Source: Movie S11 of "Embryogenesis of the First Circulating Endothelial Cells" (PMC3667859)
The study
The authors use time-lapse imaging of transgenic quail embryos, local electroporation and transplantation to study where early endothelial cells come from and how they behave as vessels form and blood flow begins. Tg(tie1:H2B-eYFP) quail carry a nuclear YFP driven by the Tie1 promoter, which marks endothelial and endocardial cells and also early hematopoietic stem cells.

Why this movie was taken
It belongs to the transplantation tests. Only donor cells carry YFP; bright spots in the grey-scale fluorescence are donor nuclei. Panel a (left): Tie1-YFP tail bud tissue placed in the mesodermal space of a wild-type quail embryo, lateral to the somites. Panel b (right): a dispersed cell suspension from HH10 Tie1-YFP embryos, injected at several sites parallel to the vertebral axis of a wild-type embryo (quail or chicken; not specified for this movie). Wide-field images are stitched from tiles, ventral view. White circles are the authors' marks. Stated intervals: 5.0 min (a) and 6.8 min (b); separate printed clocks run 0–16.13 h and 0–22.66 h. Scale bars 100 µm.

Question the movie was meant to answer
What do donor Tie1-YFP cells do over time in a host embryo, when grafted as tissue or as dispersed cells?

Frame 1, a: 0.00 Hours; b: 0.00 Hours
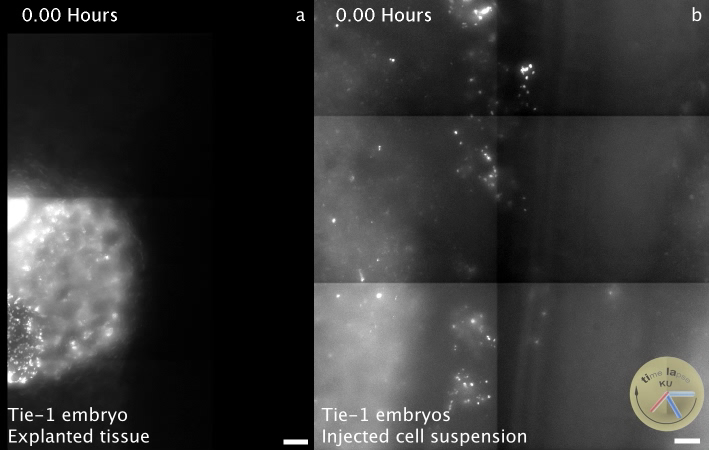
The system is the primary vascular network of the early avian embryo and the endothelial cells that build it. In amniotes, angioblasts arise in the mesoderm, migrate individually or in cords, and join into a plexus that remodels once blood flows. VEGF and extracellular matrix help guide them. Because H2B-eYFP binds chromatin, each bright nucleus reports a donor cell that has activated the Tie1 promoter; host endothelium is present but unlabelled, as are donor cells that have not activated Tie1. The experiment asks whether donor cells leave their implantation site, move through foreign mesoderm and join host vessels, and whether intact tissue and separated cells behave alike.

At the start, the tail bud graft is still a compact, rounded mass. Punctate nuclei, densest in one patch at its edge, show that some cells already express Tie1, though the diffuse glow is probably out-of-focus light and autofluorescence, so cells cannot be counted. No distinct nuclei are evident in the host tissue beyond it, so dispersal has not visibly begun.

The injected cells lie in separate clusters roughly along the host axis, with a few scattered singly, probably reflecting the injection sites rather than migration. Some very bright clumps may include dying cells. No vessel-like pattern is apparent yet.

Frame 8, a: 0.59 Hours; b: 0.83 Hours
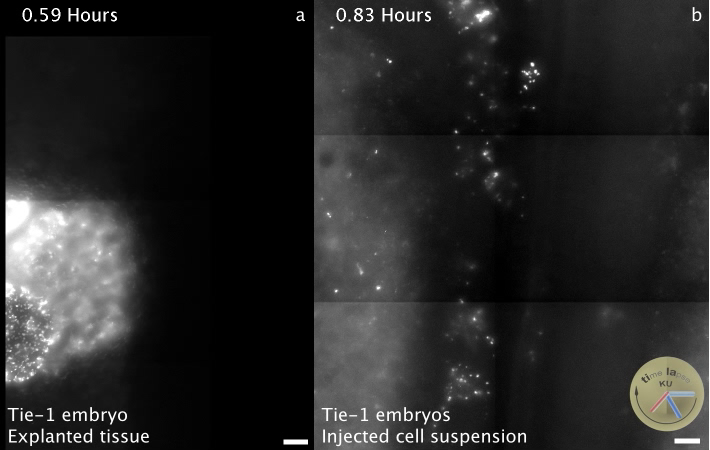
The donor cells are still settling in, and local rearrangement is more evident than dispersal. In the tail bud graft, the rounded patch of sharp puncta enlarges steadily while the tissue beside it pulls back along its lower margin. Half an hour is too short for proliferation to explain this, so the graft is probably rounding up, tilting or opening as its cut edges heal and adhere to host tissue. The patch may therefore reflect exposure or a change in focal plane rather than new Tie1 activation, and its finest puncta may include debris rather than nuclei. No distinct nuclei have left the graft.

Among the injected cells, one compact cluster near the axis loosens into separate nuclei, and the most posterior-looking group also resolves into more discrete points. This could be early cell motility as loose aggregates separate, though improved focus could contribute. The clusters largely keep their places, and no cords or shared migration direction have appeared.

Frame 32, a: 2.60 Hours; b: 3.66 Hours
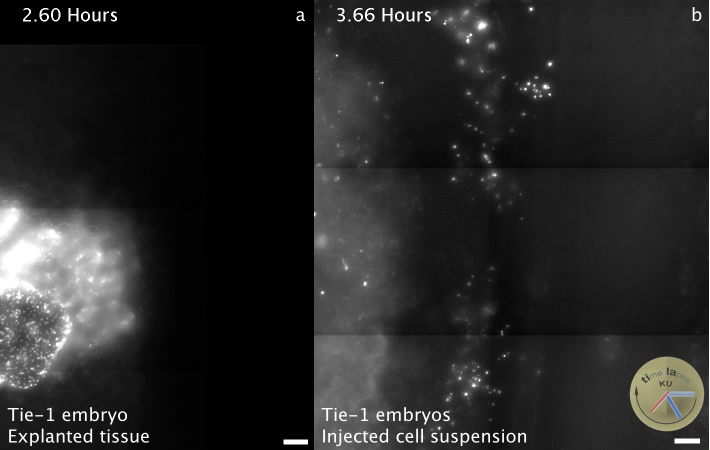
The injected cells are now becoming individually motile, while the tail bud graft still changes shape as a block. In the suspension host, nuclei spread out from their clusters and occupy gaps along the axis, so the once-separate upper groups form a looser, discontinuous band. The compact lateral cluster broadens and one nucleus sits apart from it. Single nuclei also stand clear of the posterior group. The spread goes in several directions, suggesting exploratory movement through host mesoderm; host tissue deformation probably carries some cells too, and new Tie1 activation could add nuclei. No continuous cords have formed.

In the graft, the punctate patch keeps widening and gains a smooth, nucleus-rich rim. This outline suggests a curved cell layer, perhaps a fluid-filled vesicle swelling as the cut tissue seals, though its identity is a guess. The smooth growth makes a focus change alone less likely. Faint wisps fringe the graft, but no distinct nuclei have clearly escaped into the host.

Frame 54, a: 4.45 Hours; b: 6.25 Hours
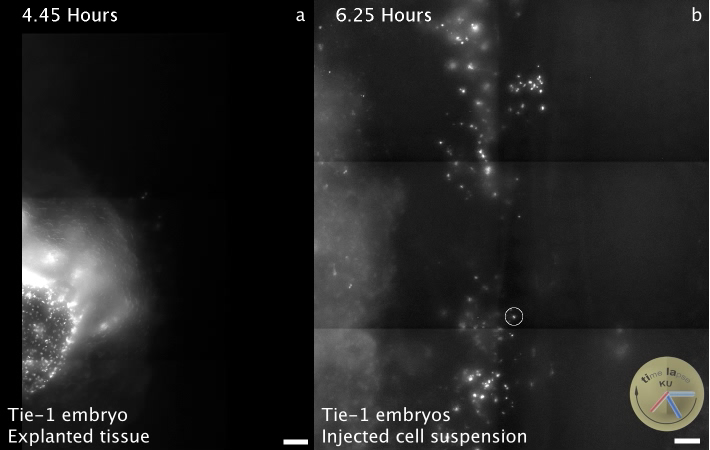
The tail bud graft is starting to release donor cells. A few faint, separate nuclei appear in host tissue beyond its far margin, the first convincing outliers. Their late, gradual appearance suggests cells migrating out, though they could have left earlier and only now become bright or focused enough to see. The graft's lumpy surface smooths, and fine streaks curve along its outer edge, probably elongated nuclei in a spreading, stretched layer. The nucleus-rich patch is now partly cropped, and its visible rim straightens rather than bulging, so the steady swelling of a vesicle is less well supported.

Among the injected cells, motility is individual and reversible: the nucleus that stood apart from the lateral cluster rejoins it, while others move out on the opposite side. The anterior band includes a short file of nuclei along the axis, possibly an early cord or alignment with a host vessel. The authors circle one nucleus beside the posterior group, but its path is still too short to interpret. The gap between anterior and posterior groups persists.

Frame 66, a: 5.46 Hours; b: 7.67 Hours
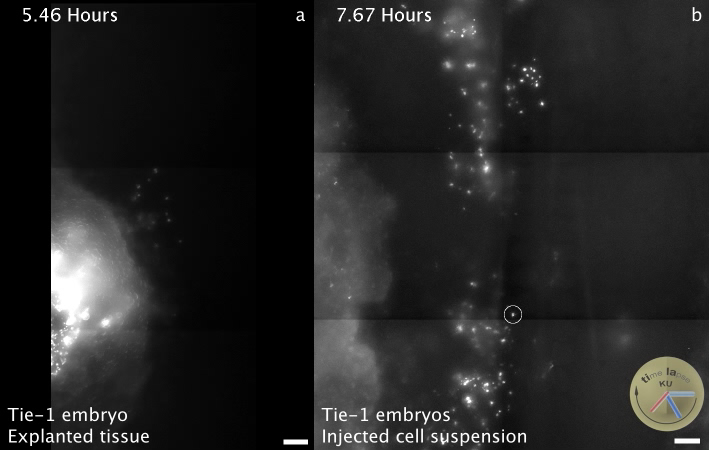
The tail bud graft is now shedding donor cells into the host as separate migrants. The few outliers become a loose group of about ten nuclei beyond the same margin. The leading nucleus moves steadily away, roughly 110 µm in an hour, and most of the others follow in much the same outward direction at half to two-thirds of that speed, while nuclei on the graft's flank shift only 20-30 µm the other way. Unequal speeds argue for active migration, but the common direction means shared tissue movement may carry the whole group. New arrivals probably include cells leaving the graft, but also nuclei brightening or entering focus. Escape from one side suggests a local guidance cue, matrix path or opening, none of which is visible. The nucleus-rich patch is increasingly cropped and obscured by glare, so its apparent shrinkage does not show cell loss.

The injected cells keep rearranging locally: the lateral cluster opens into a looser, partly ring-like arrangement. The circled nucleus barely moves and remains isolated. The anterior file has not lengthened into a continuous cord, leaving vessel alignment unproven, and the gap between anterior and posterior groups persists.

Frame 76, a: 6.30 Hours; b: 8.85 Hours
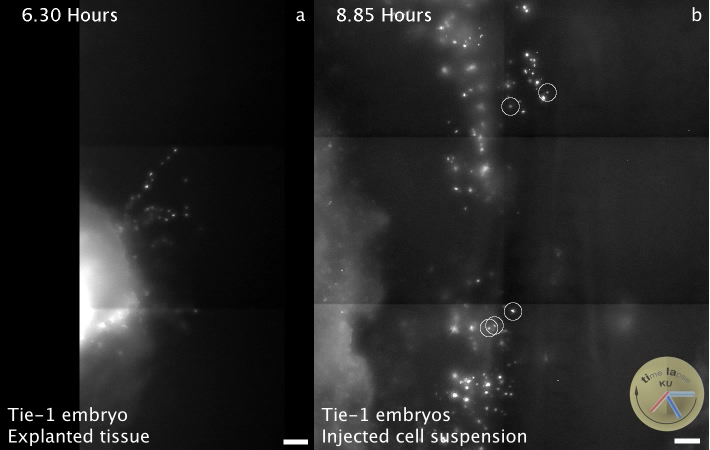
The tail bud graft's escaping cells are arranging as strings, an early sign of cord-like organisation. The loose outliers resolve into a slanting file of roughly eight nuclei reaching back toward the graft and a second, shorter row beside it. A further nucleus becomes distinct off the lower flank. Followers probably use adhesion to leaders, a shared matrix track or host vessels, none of which is labelled. The outermost nuclei move outward almost in step, about 75-115 µm in fifty minutes, and inner ones 40-70 µm, so outward displacement or stretching of the tissue probably adds to active migration. The graft's surface streaks blur as the outliers sharpen, so a focus change may reveal some apparent recruits.

Among the injected cells, the ring-like lateral cluster narrows into an elongated column, showing that its arrangement was transient. A nucleus newly marked by the authors slips out of the cluster's edge and shifts about 50 µm along the axis, while a fainter marked one nearby moves only about 15 µm. The authors also mark a closely spaced pair in the posterior group, possibly daughters of a division, but no mitosis is resolved. The isolated circled nucleus barely moves, and the axial gap persists.

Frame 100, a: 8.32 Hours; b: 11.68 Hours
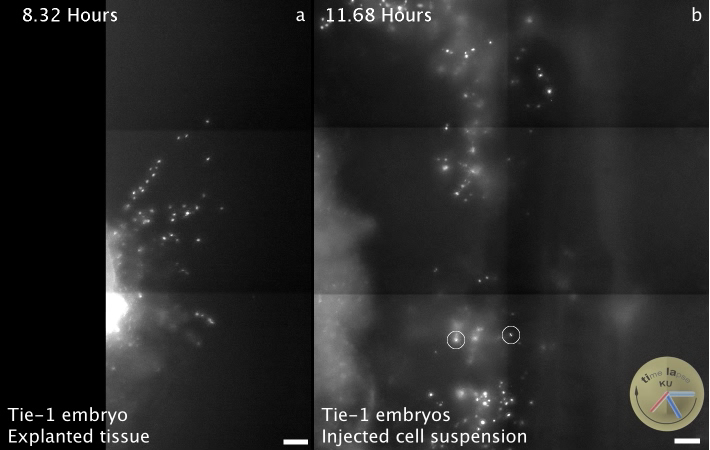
The tail bud graft is now seeding host tissue with several streams of donor cells, the strongest sign yet of collective, vessel-like outgrowth. The slanting file lengthens from roughly 300 to nearly 500 µm as its foremost nucleus advances about 170 µm, while its base keeps much the same place and intermediate nuclei fill in. This supports active, leader-first migration, although tissue stretching may contribute. The second row spreads outward, a third sharpens below it, and a short chain appears off the lower flank. The graft's margin withdraws, so retraction probably strands some cells.

Some injected cells begin to move in jumps. At 9.2 h the nucleus marked beside the lateral column goes, and a short streak appears about 250 µm along the axis for a single frame; the authors' circle treats them as one cell. The fainter marked nucleus first creeps, then runs about 300 µm into the gap in 70 min, including roughly 90 µm within one seven-minute interval, and disappears. Most nuclei shift about 4 µm per interval, so crawling is an unlikely cause. Early blood flow, with pauses against a vessel wall, fits better: the authors describe such saltatory motion in whole Tie1 embryos, and vascular networks at these stages already conduct a rudimentary circulation (PMC2939056). Neither vessel nor flow is visible here. The isolated nucleus resolves into two, possibly by division; one stays and the other joins the posterior pair, whose members are marked moving apart. No cord bridges the gap.

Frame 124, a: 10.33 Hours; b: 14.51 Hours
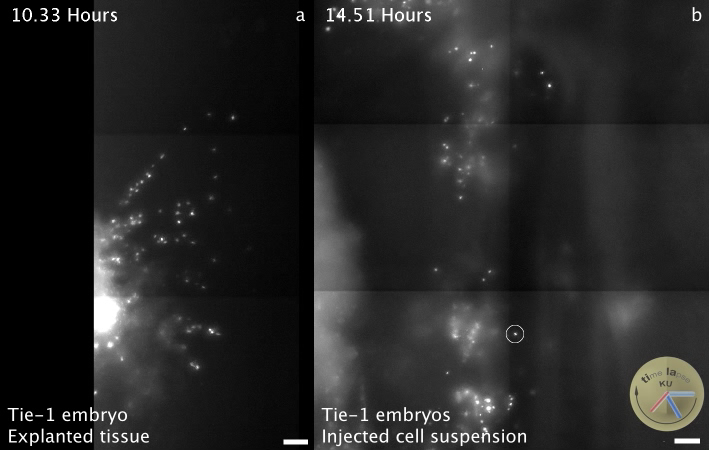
The tail bud graft's leading cells are pulling ahead of their followers, so the slanting file is opening into a sparse front. The foremost nuclei advance roughly 100 µm while most of the file moves far less. Unequal speed within one row favours active migration over uniform tissue displacement, and weakens my reading of a cohesive cord; cells may instead follow one another along a shared matrix track or host vessel. Other donor cells fan outward in different directions, and more nuclei appear along the graft's lower flank, so release is no longer one-sided. A nucleus there becomes a close doublet, possibly a division, but passing defocus leaves a neighbour sharpening equally plausible.

The injected cells mostly stay local, and no further long jump is marked. One of the formerly paired nuclei emerges from the posterior patch and edges about 55 µm away from the axis, roughly 30 µm of it within one interval, then stops; this could be crawling or a brief push by flow. The nucleus circled on the other side of the patch shifts only about 15 µm. The two posterior patches keep their places, while the lateral column shows fewer nuclei, through dimming, defocus or loss. No cord bridges the gap.

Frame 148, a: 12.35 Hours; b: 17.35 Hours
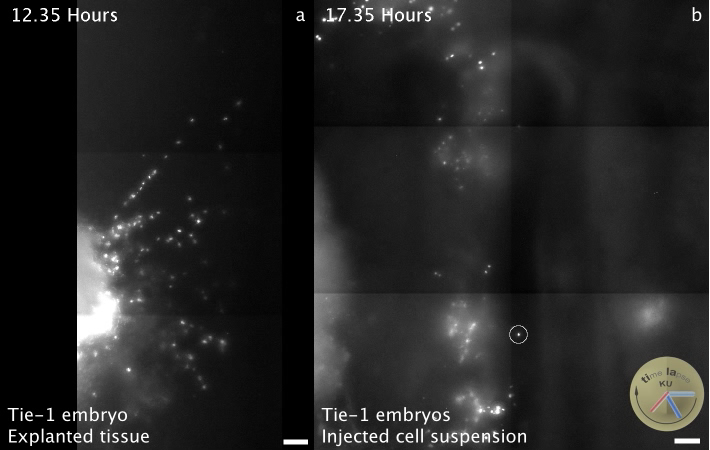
The tail bud graft's first stream is narrowing and lengthening into a chain, the way quail Tie1 endothelial cells also move in short chains during plexus formation (PMC2939056). Its inner row, two nuclei wide in places, draws into a straight, nearly single file as the row's front nuclei advance about 65-85 µm and its rear ones only 25-35 µm. The foremost nuclei of the stream slow to about 65 µm in two hours, so the front of the row closes on them while the rear lags. This partly restores the cord reading I weakened last time, although a shared matrix track or host vessel could impose the same line. Outgrowth is now faster elsewhere: one of the lower rows moves outward 100-120 µm, and a row off the lower flank extends roughly 85 µm. The former doublet leads that row and separates, which fits either daughters or neighbours. The graft's larger bright patch mainly reflects reframing, not growth.

The injected cells remain local: short alignments form within the posterior patches, but the circled nucleus hardly moves and the gap persists. Across the axis, a bright nucleus disappears within a single interval, near 15.6 h, while its dimmer, fading neighbour lingers only one frame longer. So abrupt a loss fits departure into flow, though death or defocus cannot be excluded. The lateral column dims, which probably includes defocus.

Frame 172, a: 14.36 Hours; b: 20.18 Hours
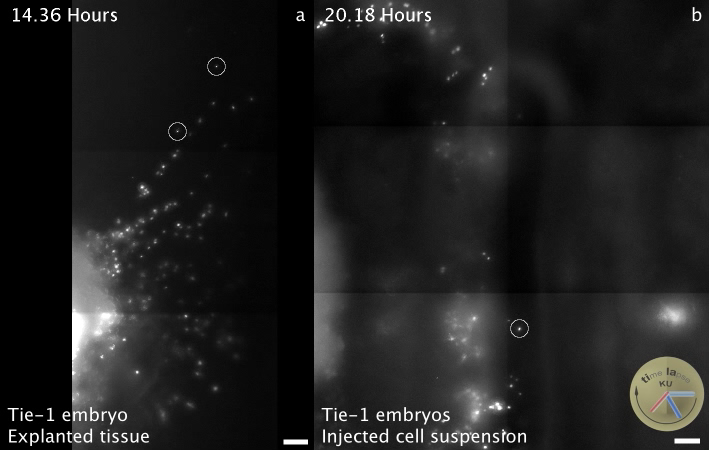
The tail bud graft's donor cells now make abrupt hops, probably because some have entered the host circulation. At 14.0 h several bright nuclei appear within one five-minute interval beside the base of the first stream, where a few were already grouped, and the fluorescence there roughly doubles. In the next interval the authors' circle passes from this clump to a nucleus about 140 µm along the stream, which then slows, some 250 µm covered in 20 min. Another nucleus had appeared abruptly beyond the stream, paused about a quarter of an hour, hopped roughly 130 µm in the next 15 min and halted. Most donor nuclei shift only about 4 µm per interval, so these stop-and-go moves outrun crawling and fit cells carried by flow and lodging on vessel walls, as the authors describe in whole Tie1 embryos. Flow and walls are unseen, and identity across the longest hop is inferred. Tie1 also marks hematopoietic stem cells, so the hoppers need not be endothelial.

The streams themselves advance gradually. In the first, middle nuclei move 110-125 µm, trailing ones 70-80 µm and the foremost about 55 µm, so it thins into a spaced chain; the row beneath extends about 75 µm.

Among the injected cells, anterior nuclei outline a looser arc, but the circled nucleus moves only about 25 µm, posterior patches mostly stay put, and the gap remains.

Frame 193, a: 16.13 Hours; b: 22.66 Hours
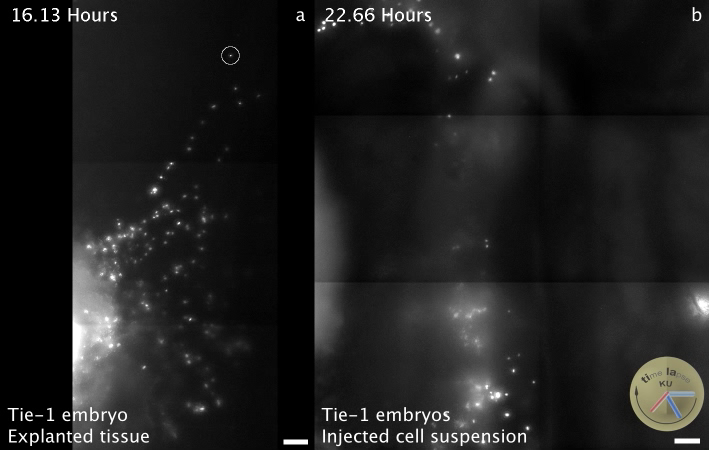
The tail bud graft's first stream persists as a chain while hopping becomes rare. The clump beside its base compacts and at least one nucleus moves from it into the file ahead, so some of the clumped cells seem to be joining the stream. Nuclei along the chain advance about 65-105 µm, although the outermost moves only about 30 µm. The clump's persistence for nearly two hours favours adhesion after arrival, whether its cells came by flow or by crawling. The remaining circled nucleus, which came by hops, now moves only about 65 µm in small steps, as expected of a lodged cell that crawls. The other marked nucleus is lost at once, and a close pair appears beside the stream for a single frame, so some donor cells are probably still passing through. The lower rows interleave, as in a developing plexus, but lumens and host vessels remain unproven.

Among the injected cells, a few separate nuclei beside the posterior patch move 60-95 µm along the axis, most of the patch 15-60 µm, suggesting active migration with some shared tissue displacement. The long-stationary circled nucleus vanishes within one interval while a neighbour stays sharp, so detachment into flow is likelier than defocus, though death is possible. The anterior arc persists, but the axial gap stays unbridged. Here intact tissue yields directed streams and dispersed cells form local arrangements, while cells from both can move or vanish suddenly.

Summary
Early avian vessels arise as endothelial cells migrate through mesoderm, adhere into cords and form a plexus that soon carries blood. Here only donor nuclei that have activated Tie1 are visible.

The tail bud graft reshaped as a block until a few nuclei stood beyond its margin at 4.45 h. By 6.30 h they formed a file about 300 µm long. By 8.32 h the file reached nearly 500 µm and further rows were spreading. Leaders pulled ahead by 10.33 h, then slowed as the row behind narrowed and lengthened into a chain (12.35 h). Near 14 h some donor nuclei moved in hops of up to about 140 µm in five minutes and others appeared abruptly in a clump. By 16.13 h, streams fanned widely and the lower rows interleaved. Adhesion and shared tracks probably keep followers in line; tissue stretching and graft retraction may contribute.

Injected cells loosened from their clusters by 3.66 h and mostly stayed local. A few moved in bursts: one marked cell apparently jumped about 250 µm in a single interval at 9.2 h, and another ran about 300 µm in 70 min before vanishing at 11.4 h. Other nuclei vanished within one interval (15.6 and 21.5 h). Short alignments and an anterior arc formed, yet the axial gap remained unbridged at 22.66 h.

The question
Donor Tie1-YFP cells show two kinds of motion. They migrate gradually, in directed, vessel-like streams from grafted tissue and into patches, short rows and an arc from dispersed cells. A few also move abruptly, pause and disappear, far faster than their neighbours, in both kinds of transplant. The movie answers clearly that donor cells emigrate from the graft (panel a, 4.45 to 16.13 h), that injected cells persist and rearrange (panel b, 6.25 to 22.66 h), and that some in both panels make jumps (b, 9.2 and 10.3-11.4 h; a, 13.8-14.4 h). Entry into host circulation is the best explanation, and matches saltatory motion in the authors' other Tie1 recordings, but vessel walls, lumens and flow are invisible here, so it is inferred. What the cells become is only partly answered. Because tissue source, implantation site and possibly host species differ, the contrast between panels cannot be credited to dispersal alone.

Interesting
1. Jumping cells stop and sometimes stay. A hopping cell near the first stream halted and then moved only about 65 µm in under two hours. It may have lodged on host endothelium, or flow may have been interrupted; I am confident of the change in speed, moderately confident of flow, and unsure that the cell settled. Test: faster confocal imaging with a flow tracer and labelled host endothelium, then stop the heartbeat and see whether hopping ceases.

2. A clump gained several nuclei within one interval at 14.0 h, and nuclei remained there at 16.13 h. It could be cells lodged from flow, a group detached from the graft, or emerging blood cells; division or gradual convergence alone is too slow. Confidence in arrival by flow is moderate, in cell type low. Test: photoconvert graft cells and stain the clump for endothelial and hematopoietic markers.

3. Emigration begins on one side, then fans out. This could reflect a local host attractant, a matrix opening or the graft's own polarity; confidence is low to moderate, because glare and cropping hide much of the graft. Test: rotate the graft, place VEGF-soaked beads or inhibit VEGF signalling.

